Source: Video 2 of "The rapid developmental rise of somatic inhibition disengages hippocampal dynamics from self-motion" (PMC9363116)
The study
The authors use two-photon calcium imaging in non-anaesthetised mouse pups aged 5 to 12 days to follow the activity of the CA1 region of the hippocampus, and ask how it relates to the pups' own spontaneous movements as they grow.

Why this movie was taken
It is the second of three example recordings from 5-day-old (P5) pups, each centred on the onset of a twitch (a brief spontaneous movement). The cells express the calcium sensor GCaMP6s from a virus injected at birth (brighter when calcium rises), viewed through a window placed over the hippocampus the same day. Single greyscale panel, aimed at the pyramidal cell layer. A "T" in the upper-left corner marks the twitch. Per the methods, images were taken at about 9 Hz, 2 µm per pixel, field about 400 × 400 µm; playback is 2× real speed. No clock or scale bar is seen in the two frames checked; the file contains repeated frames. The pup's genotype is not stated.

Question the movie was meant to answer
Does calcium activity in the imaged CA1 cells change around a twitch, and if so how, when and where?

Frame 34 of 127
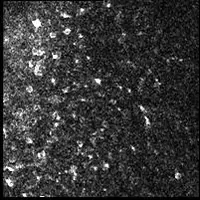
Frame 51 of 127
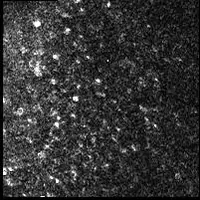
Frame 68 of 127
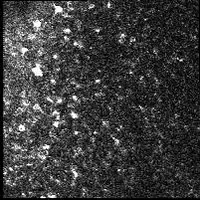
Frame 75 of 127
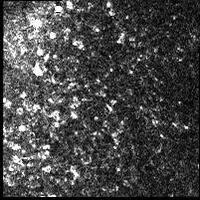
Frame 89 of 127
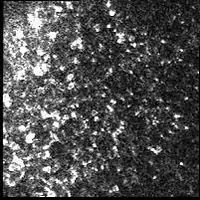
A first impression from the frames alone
A few CA1 cells brighten just before the twitch mark. Seen: the large cell is only a faint ring at frame 58 and is near the display ceiling with short processes at frame 61, before the T. The dense cluster also climbs. The notes put this at frame 60, about one image (0.1 s) before the mark. Known: GCaMP6s rises slowly, so the spikes probably came earlier than the visible rise, and feedback from the marked onset is a poor explanation. Inference: these cells may receive motor-related or brainstem arousal input, respond to an unmarked smaller movement, or fire by chance. The large soma could be an interneuron recruited first.

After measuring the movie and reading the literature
A few cells brighten before the twitch label
In a 5-day-old mouse a few hippocampal cells do light up just before the label marking a twitch, but no more than at other moments before it, and the most striking cell does not do so at the other twitch filmed in the same tissue.

The untested part first: the movies carry no movement trace or cell-type label, so neither a motor cause nor an earlier unscored movement can be tested here.

In newborn mice CA1 usually lights up after a twitch, read as sensory feedback. The first reader saw cells brighten before the T. That is there. The T first appears at frame 62. One image earlier, about 0.1 s, the large cell jumps from 149 to the display ceiling, having been raised from about five images before. Two small sources also climb before the mark. The dense cluster steps mainly at the mark, so that part is weak. Drift and averaging do not explain the rise.

It is not special in number. A first detector, which looked ahead past the mark, suggested 6 of 158 sources stepping together. A test restricted to images before the mark finds 4 of 166, against a baseline mean of 5.5 and maximum of 13 (p=0.75); it readily finds the later response, up to 28 sources. An unmarked population event 15-19 images earlier supplies much of that baseline.

Video 1 is the same field, giving the same cells a second twitch. The large cell does not lead there: 1 of 2. One small cell rises two images before the mark in both. Joint leaders reach p=0.03 at one threshold but not at others, and there is no overall correlation. Against my reading, Video 1 itself does have more early cells than chance (7 of 166, p=0.001), and its field mean rises 0.3-0.4 s before the T. Video 3 does not (2 of 134, p=0.39). So a pre-mark excess occurs in 1 of 3 P5 movies, and not in the one reported.

The paper describes P5 activity as following movement and discusses a pre-movement build-up only at P12. Its plots nevertheless show P5 activity climbing for seconds before twitches. That long rise does not resemble a brief motor copy; known midbrain units lead twitches by 10-70 ms. It could come from twitches in bouts. Labels were placed by hand from piezos or cameras, and the authors concede undetected movements.

My conclusion: ordinary ongoing firing near a hand-placed label (about 75%: 50% chance timing, 25% an earlier or unscored movement; inferred). Motor or arousal input remains possible (about 10%). The large cell looks like an interneuron, but that is shape only. The deposited dataset (DANDI 000219) could settle it, using isolated twitches preceded by several quiet seconds.

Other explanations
1. Motor-related or brainstem arousal input before movement (about 10%). For: Video 1's pre-mark count (p=0.001); x25,y103 rises at image -2 in 2 of 2 twitches of this field; 2 of 166 ROIs exceed z>2.5 in both twitches (p=0.03, post hoc). Against: the joint result depends on threshold (p=0.10 at z>2, 0.16 at z>3, 1.0 at z>3.5); rank correlation of pre-mark steps between twitches is 0.10, p=0.18; Videos 2 and 3 are at chance; retrograde tracing found no direct brainstem input; twitch-preceding midbrain units lead by only 10-70 ms.
2. Interneuron recruited first (about 5%). For: large multipolar shape. Against: no marker in the movie; 1 of 2 twitches only; the paper's averages show no obvious interneuron lead.
3. Imaging artefact (about 5%). In-plane drift and averaging are not supported; a lasting focus shift is unlikely because neighbours do not all change, but was not measured.
4. Sensory feedback from the MARKED onset (about 5%, only if the label is late): somatosensory-evoked sharp waves in P5-6 rats peak at a median 188 ms after stimulation.

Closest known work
PMC9363116 (opened; source, nearest): same experiment; its P5 averages show activity building before twitches without comment. Left over: only the identity of individual cells in one or two twitches, which is not established as a result.
PMC6281370 (opened passages): P8 rat midbrain units fire 10-70 ms before twitches; different region, shorter lead.
PMC10217913 (opened passages): stimulation-evoked hippocampal sharp waves in P5-6 rats at 188 ms; the feedback order.
PMC9762703 (opened passages): neonatal CA1 two-photon bursts; states that sharp waves frequently follow twitches.
PMC11082381 (search abstract only): entorhinal excitation precedes early sharp waves; not a lead over movement.

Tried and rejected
More cells than chance before the mark in Video 2: first suggested by a detector that looked ahead (6 of 158), rejected by the causal test (4 of 166, p=0.75). Large cell as repeat leader: rejected in Video 1 (31-45 up to the mark, reaching about 200 near the end). Fixed leading order: rho 0.10, p=0.18. Joint leaders: p=0.03 at one threshold only. Pre-mark rise as a P5 rule: Video 3 field mean rises only from image +2. Averaging and drift: not supported. Texture as a late-label test: ambiguous. Not possible here: alignment to EMG or piezo, many twitches, GABAergic labelling. Eight paper searches; no report found of individual CA1 cells leading twitches.

